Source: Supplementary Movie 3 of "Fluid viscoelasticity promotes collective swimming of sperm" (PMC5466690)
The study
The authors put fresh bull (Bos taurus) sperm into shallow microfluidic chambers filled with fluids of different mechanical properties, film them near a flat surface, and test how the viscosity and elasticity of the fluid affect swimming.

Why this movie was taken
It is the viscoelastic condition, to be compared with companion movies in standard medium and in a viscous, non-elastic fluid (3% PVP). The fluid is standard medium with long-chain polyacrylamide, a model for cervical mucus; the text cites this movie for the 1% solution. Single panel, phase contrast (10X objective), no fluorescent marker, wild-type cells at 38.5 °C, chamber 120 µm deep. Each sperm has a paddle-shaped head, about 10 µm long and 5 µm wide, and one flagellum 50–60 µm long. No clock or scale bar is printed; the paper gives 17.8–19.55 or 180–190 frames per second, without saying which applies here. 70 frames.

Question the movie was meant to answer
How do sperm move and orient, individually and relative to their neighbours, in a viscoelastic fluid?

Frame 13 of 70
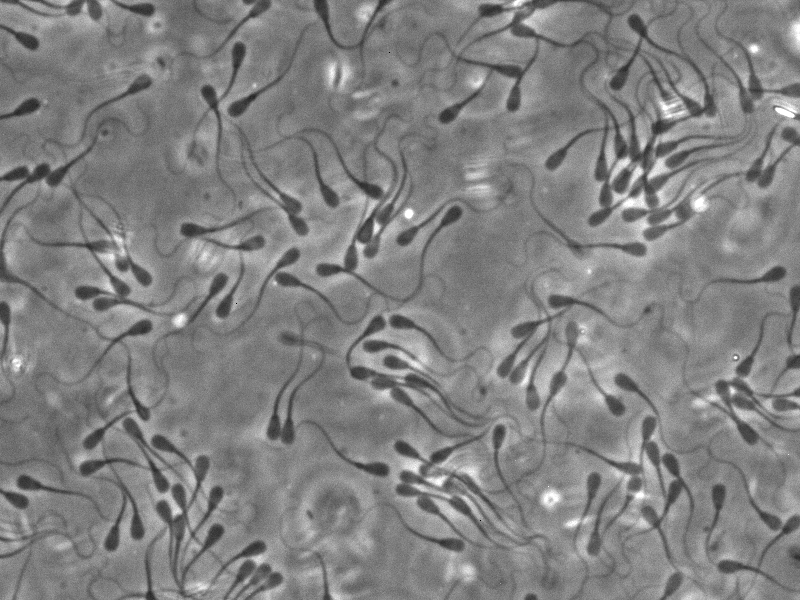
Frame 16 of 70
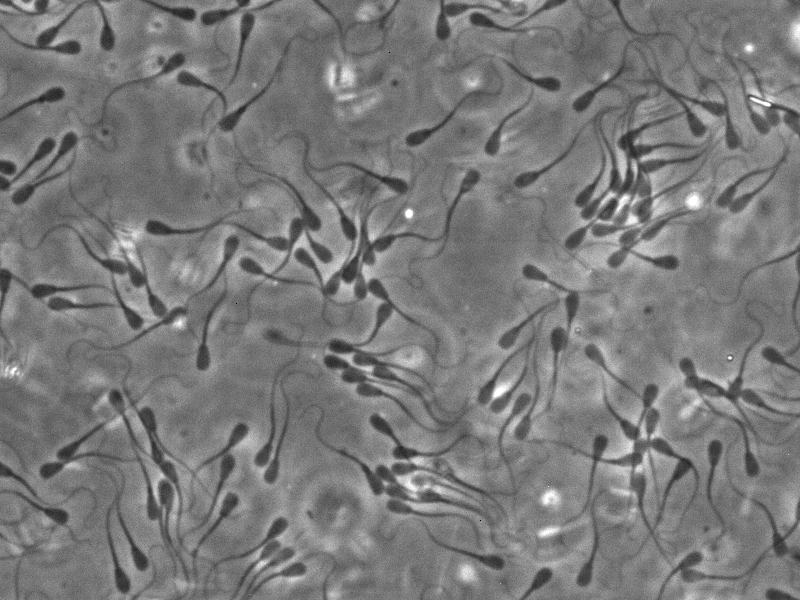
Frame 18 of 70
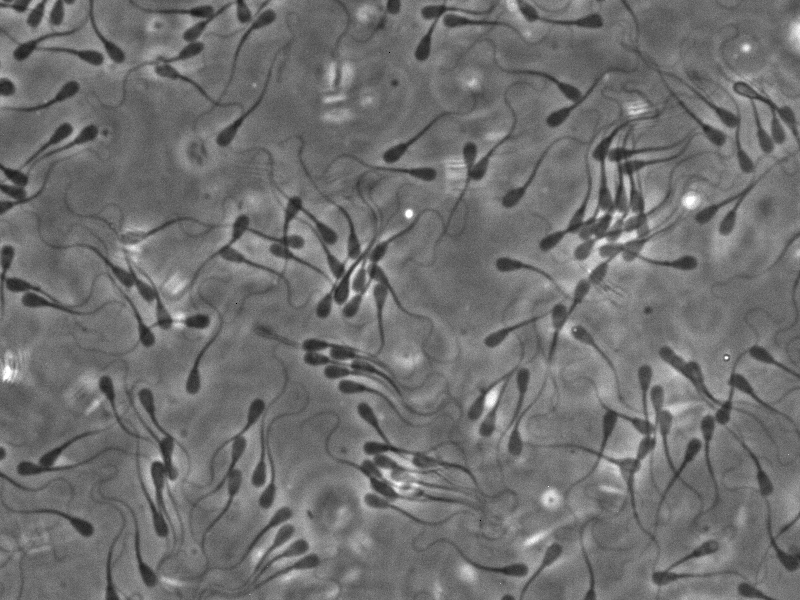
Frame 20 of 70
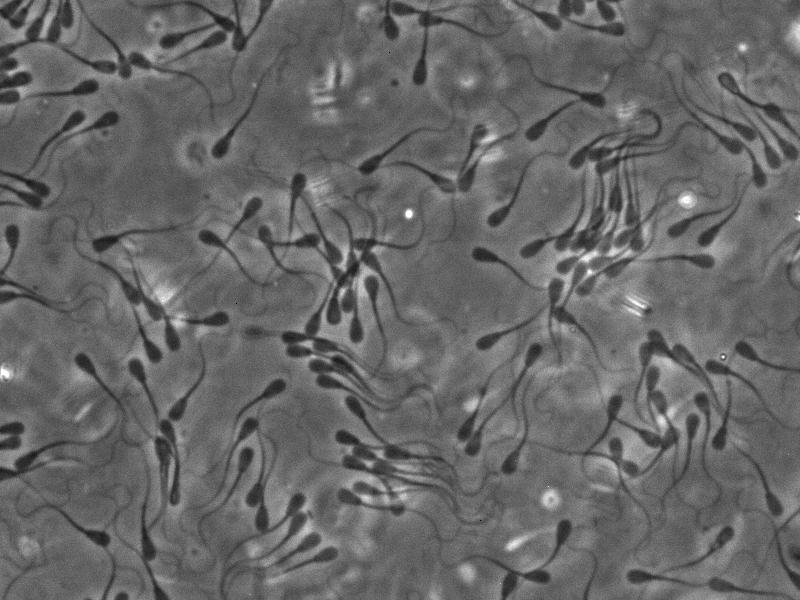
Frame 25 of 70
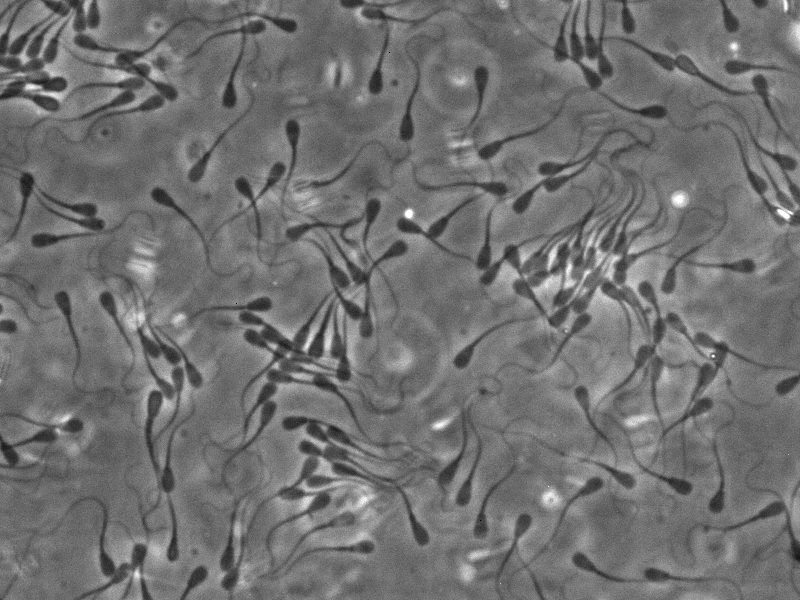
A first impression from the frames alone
Two differently directed sperm groups appear to fuse into one row with an intermediate heading. In frames 12-16 a group facing mostly down and a stream facing left and slightly down interleave heads and tails. Through frames 20-28 their flagella gather, and by frames 32-35 many of the cells leave as one staggered row facing down-left, between the two starting headings. The notes record the mixed streams and the later nine-cell row, but not that the collision may have averaged the headings. Other groups here cross at about right angles and leave with their headings unchanged (centre, frames 25-40). Two outcomes are therefore seen, and a crossing-angle threshold for fusion is a possible explanation (inference). Fusion above some acceptance angle would make groups grow by collision, which is more than pairwise alignment. Cell identities are hard to keep inside the jam, so the row could instead be mostly one parent stream after the other has left.

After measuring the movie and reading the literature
Two sperm groups collide and partly fuse
In one collision in a mucus-like fluid, at least seven tracked bull sperm from two groups swimming about 60 degrees apart briefly left together as one row on a heading in between, while several other cells passed through unturned.

First, what is missing: an angle rule for fusion needs many group collisions in elastic and non-elastic fluid. This movie gives one fusion and two crossings, and the controls analysed have no clear groups. So the event can be judged; its rule and cause cannot.

Bull sperm in polyacrylamide gather into loose groups swimming side by side. At the upper right a descending group (seven tracks, mean 87 degrees; 0 is left, 90 down) met a left-going stream (six tracks, mean 25 degrees). The refuting test was whether the emerging row is one parent with an unchanged heading. It is not. Checking every frame of the jam, I followed eleven cells across: three of four descending cells and four of seven stream cells joined the row. In frames 28-35 these seven headed 47-55 degrees. The stream cells had turned down and the descending cells left. A single turn of this size is little more than ordinary wandering (SD 18-21 degrees); meeting from both sides is the stronger evidence.

Several measurements narrow this. Three stream cells left separately and one descending cell was still at 80 degrees. About four heads in the row have unresolved parents. The SD of 2.5 degrees is the tightest window; others give 6.5 to 14. Two descending cells had begun turning as contact started. By frames 46-52 the row read 29-39 degrees, nearer the stream's original course, so 'averaged' describes a passing stage. Possible image drift could not be settled, but subtracting any of four estimates leaves the row between its parents.

Two other group collisions, each at about 100 degrees, crossed with headings roughly kept: the centre and, later, the upper right. In single-cell encounters, cells ended aligned and near in 7 of 8 cases at 30-60 degrees, 2 of 9 at 60-90 and 0 of 59 above 90. That fits capture at acute angles, though this collision sits at the edge where most pairs did not align. Viscous PVP gave 3 of 4, 4 of 10 and 2 of 54, so nothing here ties the turning to elasticity.

The paper says clusters split and form, and Fig 1c appears to circle this row as a still; it does not analyse collisions. Simulated sperm clusters were already reported to rotate and merge, or part. What remains is one traced example in filmed sperm: a new case of a known kind. Scoring many group collisions against angle, size and fluid would test the rest.

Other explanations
(1) The row is one parent stream with unchanged heading (the stated refuter). For: inner A cells (106, 114, 141, 233) were not assigned one by one, A33 and 86/156 were lost, and 3 of 7 B cells did leave unturned. Against: 7 cells of both parents followed across. About 0.08.
(2) Group A turned by itself. For: A131 and A161 already read 65 and 51 in frames 10-16 as contact was starting; A's spread was 16 deg; ordinary wandering is 18-21 deg; the row continued toward B's heading. Against: B cells turned the other way by about 20-28 deg and the row is tight. Partial role likely; sole cause about 0.13.
(3) Steric alignment of flat slithering swimmers without elastic coupling. For: PVP pairs show the same trend. Against: the paper finds large clusters only in elastic fluid. Not separable here; about 0.4 as main cause.
(4) Stream absorbs the other group (B recruits A) rather than mutual averaging. For: final 29-39 deg is nearer B's 25 than A's 87. Against: B's own cells rotated to 52-54 first. About 0.3 as the better description of the whole event.
(5) Common drift or swirl. No flow measurement was possible; constant drift does not remove the result, and cells crossing the jam in other directions kept going. About 0.04.

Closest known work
NEAREST: PMC5908526 (passages opened), simulated sperm suspensions: approaching clusters 'either rotate to swim in the same direction and merge to form a bigger, synchronized cluster, or instead swim in opposing directions and move apart'. Same: rotate-and-merge. Differs: planar simulation, swimmers cannot pass over each other. What is left as new: one traced example in filmed sperm in polyacrylamide, with partial fusion and pass-through.
PMC5489493 (passages opened), actin filaments: acute collisions (<60 deg) seed clusters; in/out angle statistics. Single filaments, different system.
PMC5466690 (source, opened): dynamic clusters, no collision analysis.
PMC9535079 (passages opened): same bull sperm clusters; joining and leaving, straighter swimming; no group collisions in passages read.
PMC6197292 (passages opened): simulated human sperm clustering; no merging angle in passages read.
PMC4550276 and PMC5121419: seen in searches only, not opened.

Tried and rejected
First detector run gave no output and was rewritten. Head orientation rejected as heading (frame-to-frame swing). Automatic identities failed in the jam for 44/161, 26/189, 131/302, 41/33/264, 149/232 and 184 and were corrected by eye; A33 and 86/156 could not be finished. The strict pair test was too sparse (27 in PAM), so a shorter, looser one was used (99). A PAM-versus-PVP difference in acute pair alignment was looked for and not found. A lasting averaged heading was rejected (29-39 deg by frames 46-52). Drift correction from bright spots was tried; the four spots disagree, so no single correction is adopted. My first statement that bright spots show no drift is withdrawn.

